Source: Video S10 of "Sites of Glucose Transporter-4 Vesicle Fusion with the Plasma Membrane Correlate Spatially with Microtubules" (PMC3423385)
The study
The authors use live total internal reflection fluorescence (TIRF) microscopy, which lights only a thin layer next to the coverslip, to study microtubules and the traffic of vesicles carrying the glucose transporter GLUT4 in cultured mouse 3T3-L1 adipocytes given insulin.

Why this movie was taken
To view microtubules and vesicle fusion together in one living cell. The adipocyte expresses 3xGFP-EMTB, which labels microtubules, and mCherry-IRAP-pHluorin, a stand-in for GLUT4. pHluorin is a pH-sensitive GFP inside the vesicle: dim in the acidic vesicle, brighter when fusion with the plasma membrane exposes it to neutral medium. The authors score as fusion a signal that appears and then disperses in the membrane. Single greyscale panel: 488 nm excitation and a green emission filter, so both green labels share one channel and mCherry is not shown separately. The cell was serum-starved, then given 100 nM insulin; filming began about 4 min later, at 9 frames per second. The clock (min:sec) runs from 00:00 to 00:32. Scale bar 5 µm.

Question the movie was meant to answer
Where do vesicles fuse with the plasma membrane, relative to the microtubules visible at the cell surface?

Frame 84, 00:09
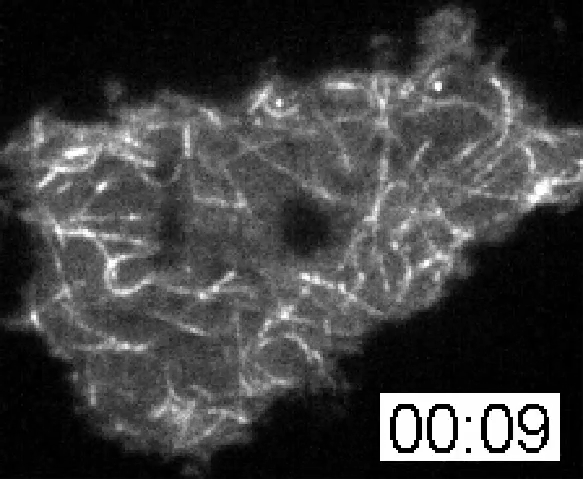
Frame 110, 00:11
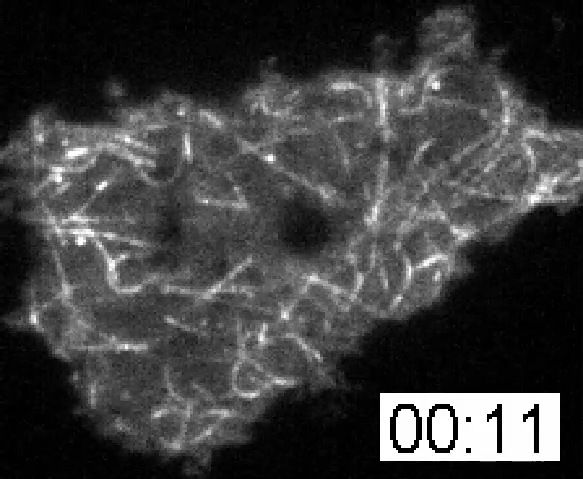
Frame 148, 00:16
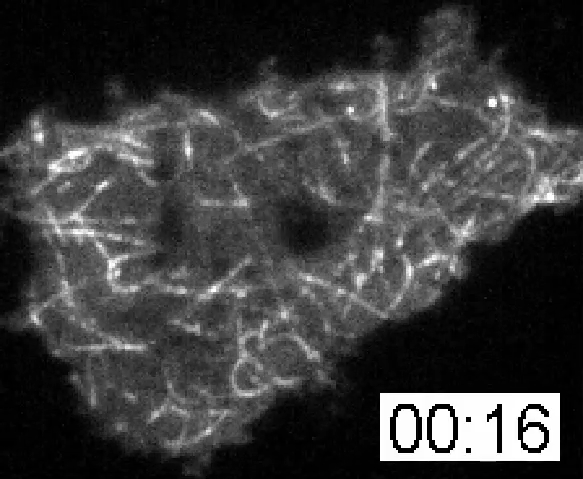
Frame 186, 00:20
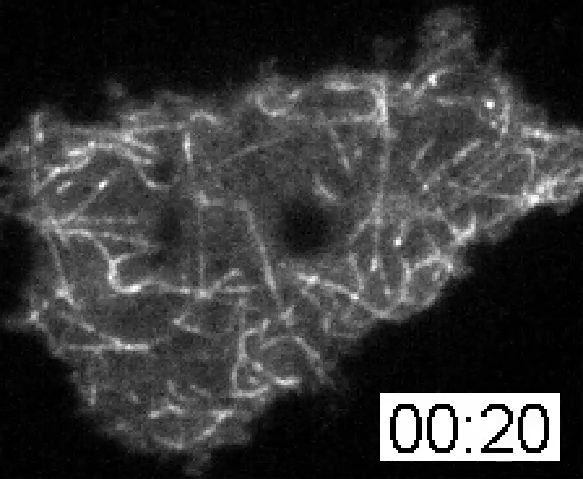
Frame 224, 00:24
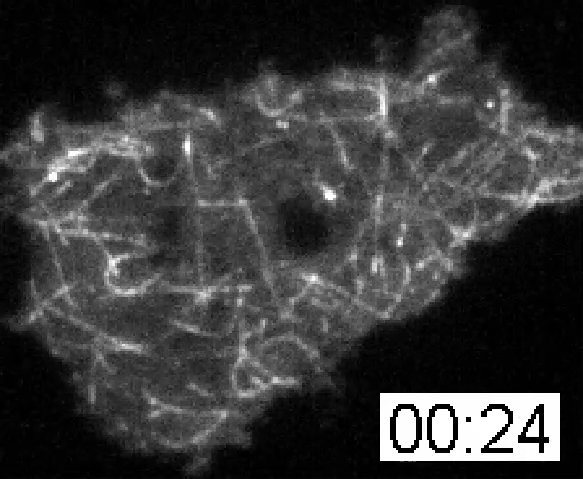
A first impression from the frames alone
The fusion hotspot persists while the microtubule arm meeting it changes: a possible pinned cortical node. Seen: up to about frame 137 a faint arm runs from above into the right end of the short segment. By frame 163 that arm is gone and a long arm runs downward from nearly the same point, where a sharp corner persists to about frame 291. Fusions occur at the point before and after the switch. Inference: the fixed element may be a cortical anchor that holds microtubules and also favours fusion, rather than one particular track. In other cells, CLASP/LL5β patches capture microtubules near secretion sites, but nothing here identifies such a patch. A smooth filament would not be expected to keep so sharp a corner unless two filaments cross or one is pinned.

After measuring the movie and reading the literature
Vesicle fusions where two microtubules meet
In one insulin-treated fat cell, two vesicles clearly merged with the surface at a spot where two microtubules meet, and the apparent swap of one microtubule arm for another is probably one microtubule changing which part of it is visible; whether the spot is an anchor was not tested.

What could not be tested comes first. Whether this corner is a cortical anchor needs an anchor marker, depth imaging and microtubule removal; none exists for this cell. The three other movies opened carry no fusion reporter by their captions. Everything below is one site in one cell.

A short microtubule segment ends at a bright corner left of a dark patch. An upper arm met it until about frame 154, then faded almost together along its length, while a lower arm brightened. This change is real, but it is not a replacement. For about 16 frames both arms were visible, and their fitted lines met within 0.4 px at frames 91-120 and 2.6 px at frames 136-153. The likeliest reading is one continuous microtubule changing which part lies in the thin illuminated layer. Depth was not measured here; Figure 4 shows only that a microtubule in another such cell spans a few tenths of a micrometre in depth.

The other filament gives a caution. It does not continue past the diagonal one, so the two form a T rather than an X. They may touch, the short one may end or dive there, or after frame 160 a single bent filament is possible.

Two clear fusions occurred at the corner, starting at frames 153 and 199; the first began during the switch. Between frames 60 and 137 there was none, so fusion before and after the switch is not confirmed within the stated interval. Events before frame 50 lay about 0.3-1 um away. Local enrichment is real: only about 1-3% of points on filaments have as many events. Yet the site was picked after the fact, and other sites in this cell reach the same counts.

Position decides nothing. The meeting point shifted about 2-4 px (0.1-0.17 um), no less than ordinary filaments (median 1.0, 90th percentile 3.0 px), and was then steady in x after frame 195. That neither shows nor refutes pinning.

The source paper already plots the frame-154 fusion at this corner in Figure 5B, describes fixed points where microtubules enter view, and suggests that microtubules specify fusion sites. I did not find the arm change or the second fusion discussed in the passages read. Secretion hotspots linked to microtubules and ELKS are known in other cells. What is left is a single, unexplained example of a known kind.

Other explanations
1. Cortical anchor holding microtubules and favouring fusion: about 12%. For: steady in x after f195; short segment ends there throughout; enrichment beyond 97-99% of filament points. Against: the point moved 2-4 px earlier, no steadier than ordinary filaments; the segment rotated about 8 deg; other sites have as many fusions; 0 clear fusions there in f60-137. Untested: no anchor marker, no microtubule removal. 
2. Microtubule-microtubule link (T-contact) without membrane anchor: a real possibility, not separable here from the best explanation; favoured over an X crossing by a check. 
3. A single bent filament after f160, with the upper arm a separate microtubule: about 12%. For: no right-hand extension. Against: arm alignment and coexistence before the switch. 
4. Old arm depolymerised and a new one grew out from the corner: under 5%; distal parts were not later than proximal ones overall, though some distal points were late. 
5. Chance repetition along a favoured microtubule: not excluded; the site was chosen after the fact. 
6. Drift or duplicated frames: excluded for the arm change.

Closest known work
Nearest is PMC3423385 (source, opened): same cell and the same f154 fusion in Fig 5B, fixed TIRF entry points, proposed scaffold role. Left as new: one arm change and a second fusion (f199) at the same corner. 
PMC6605799 (passages opened): exocytosis hotspots beside focal adhesions with microtubules, RAB6 and ELKS; other cargo and cells. 
PMC8635970 (passages opened): insulin secretion hot spots in beta cells, increased by microtubule loss; clusters need 3 or more events within 1.44 um. 
PMC5399970 (review, passages opened): CLASP/LL5 cortical microtubule complexes and secretion; searched passages gave no adipocyte or GLUT4 match. 
PMC10250740, PMC10171867: search abstracts only, not opened.

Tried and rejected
My first reading, a plain X crossing, was weakened by the missing right-hand extension. My first position estimate (about 4 px) compared different arms before and after; resampling gives about 2-4 px and a steady late position, so drift no longer counts as evidence against anchoring. Late 'upper arm' fits (f226-300) are weak residuals or the vesicle-like spot at (237,191) and were not used. A loose event detector (454 events) flagged flickering filaments and was replaced. No lower-arm propagation speed is claimed. Searches for CLASP2 in adipocytes and vesicle tethering at crossings found no direct match.

